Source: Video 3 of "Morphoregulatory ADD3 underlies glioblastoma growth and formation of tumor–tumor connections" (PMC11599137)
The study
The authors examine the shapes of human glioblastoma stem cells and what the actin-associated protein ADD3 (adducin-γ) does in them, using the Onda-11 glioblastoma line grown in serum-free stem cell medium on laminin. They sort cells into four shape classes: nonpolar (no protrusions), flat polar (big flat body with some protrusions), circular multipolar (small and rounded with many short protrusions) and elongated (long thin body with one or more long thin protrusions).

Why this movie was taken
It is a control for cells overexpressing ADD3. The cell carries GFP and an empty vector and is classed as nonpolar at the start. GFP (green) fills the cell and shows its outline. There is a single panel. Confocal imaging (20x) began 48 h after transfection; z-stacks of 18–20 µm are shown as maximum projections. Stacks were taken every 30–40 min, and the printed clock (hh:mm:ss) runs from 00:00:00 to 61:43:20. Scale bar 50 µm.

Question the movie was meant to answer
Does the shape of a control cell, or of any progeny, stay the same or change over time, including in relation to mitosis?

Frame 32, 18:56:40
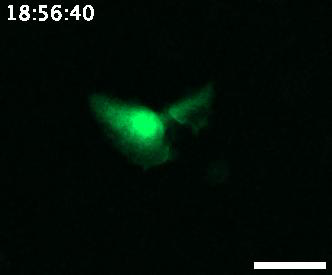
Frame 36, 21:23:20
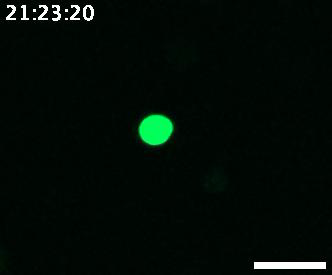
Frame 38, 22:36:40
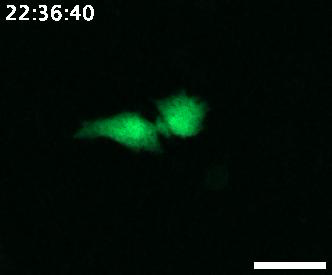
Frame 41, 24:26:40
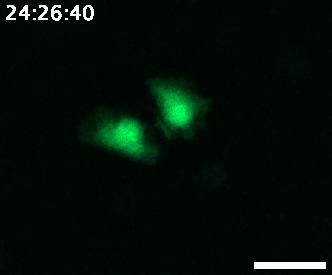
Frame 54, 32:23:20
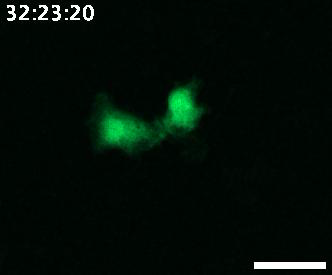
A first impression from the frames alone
The interphase neck foreshadows the position and direction of the later division. Frames: before mitosis a thin, dim neck separates the nucleated body from a far lobe. The ball at frame 36 is centred roughly 7-9 µm from the last nuclear position, displaced toward the lobe. The daughters then separate roughly along the body-lobe line. One respreads about where the lobe had been, and the gap between them lies near the old neck. Established: in other adherent cells, adhesion geometry and retraction fibres can orient spindles and guide respreading. Inference: the fading lobe may still have been a strong mechanical anchor, so interphase partitioning could bias the division axis and the daughters' territories. This goes beyond the notes, which treat the lobe mainly as a protrusion being withdrawn. One division could match by chance, and an obstacle at the neck could explain both gaps.

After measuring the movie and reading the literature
Daughter cells separate along mother's old outline
One brain-tumour stem cell divided roughly along the line from its body to a side lobe, and one daughter resettled where the lobe had been, but the narrow neck did not mark where the daughters split, and two of five elongated mother cells in the paper's movies did not divide along their old outline.

The claim first: a narrow neck before mitosis foretold where and in which direction this control glioblastoma stem cell divided. The tests it needs most, many necked and un-necked mothers, a spindle marker and a cut neck, cannot be run on these movies. There is one necked mother.

Position mostly fails. The furrow is about 9 µm from the neck and about 2 µm from the centre of the mitotic ball. The later gap stays 8-13 µm away and then drifts. The gap lies where a ball splits, not where the neck was. The ball did shift 7.1 µm from the last nuclear position, more than any normal nuclear step, but 36° away from the lobe direction; it is only 3.8 µm from the centre of the outline. The visible neighbour moved the other way, so drift is unlikely.

Direction holds in this cell. The nucleus-lobe line rises 15-18° and the daughters separate at about 19°. The body alone is over 50° off, and the whole outline 14-34° off depending on threshold. One pre-set axis would match this well by luck about 6% of the time, any of three about 18%.

Territory holds too. The right daughter settles within 4 µm of the old lobe's centre, and the daughters' overlap with the mother's outline ranks 3rd of 36 rotations.

Does the wider rule repeat? In 3 of 5 elongated mothers the daughters follow the outline, both by axis and by overlap. In 2 of 5 they do the reverse: axes about 59-79° off and overlap near the worst angle. At a higher threshold this movie itself drops out of the axis count. One of the misses, V4, overexpresses ADD3 and touches a neighbour.

What is seen is alignment and resettling. What is untested is cause: no fibre shows at the ball stage, though V5 keeps thin processes through mitosis. I judge footprint memory about 60% likely and chance about 30%.

The nearest paper I opened, PMC7614879, reports daughters reoccupying the mother's footprint in many cells; PMC12193269 and PMC4910015 explain how late-detaching or retracting edges set the axis. What is left as new is one necked example.

Fig 4D shows what appears to be this division without the necked stage, and the source passages, Fig S4 and review history that I read score shape, not direction.

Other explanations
1) Chance alignment, about 30%. For: n = 1; a match within 5° has a chance of 6% for one pre-set axis and 18% for any of three; overlap rank 3 of 36; 2 of 5 elongated mothers miss clearly. Against: lobe reoccupation and overlap also agree, though they are not independent of the axis.
2) Neck or lobe as a specific cue beyond the outline, about 6%. For: the nucleus-lobe line matches better than the outline, and the body alone is over 50° off. Against: the gap is not at the neck, the ball shift is 36° off the lobe, and there are no repeats.
3) Unlabelled cell or obstacle at the neck, about 4%. For: the neck stays nearly fixed and unlabelled cells cannot be seen. Against: the gap is 8-13 µm away and drifts; the visible neighbour is not at the neck.
4) Mitotic somal translocation as the cause of the ball shift: unlikely; 7 µm meets the loose definition but is far below the roughly 40-270 µm plotted.
5) Stage drift: unlikely, not excluded by a fixed landmark.

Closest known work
Nearest: PMC7614879 (passages opened). Control MCF10A daughters reoccupy the mother footprint and retraction fibres guide spindles; oncogenic Ras weakens this. Same: axis and footprint memory. Differs: many cells, fibres seen, no necked mother. It also offers a possible reason why tumour cells follow the rule loosely.
PMC12193269 (opened): in HeLa and NIH/3T3 the long prometaphase axis beats the interphase axis, attributed to strongly attached regions. Could explain lobe over outline, and the misses; differs in denser imaging.
PMC4910015 (opened): in HeLa, edge retraction during rounding predicts the spindle axis.
PMC7619237 (opened): shape and nuclear position set the furrow when cells do not round; rounding cells split evenly. Ours rounds fully and splits nearly evenly (right daughter 0.48-0.50 of GFP).
PMC7521479, PMC4786777: abstract openings only.
Left as new: one glioblastoma stem cell in which a dim, necked lobe lies on the division line. A single glioblastoma search found no such report.

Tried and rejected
Tests the claim needs but that cannot be run: necked against un-necked mothers in number, spindle or chromatin marker, visible fibres, imaging every few minutes, cutting the neck. Test run that came out mixed: footprint overlap in five elongated mothers, 3 near best and 2 near worst. Retraction-fibre search at frame 36 found nothing above compression noise; the lobe-mask averages in a check included clock and scale-bar pixels and are not used. Drift registration was erratic. The lobe watershed failed at frame 34. The two-object split failed for V1's fourth division, so its elongation axis (-82° at frame 89, still turning at frame 90, -47°) was used. V5's outline axis was taken at frames 32-33 (29-36°); at frame 34, half-rounded, the low-threshold axis reads 88°, which would not match.

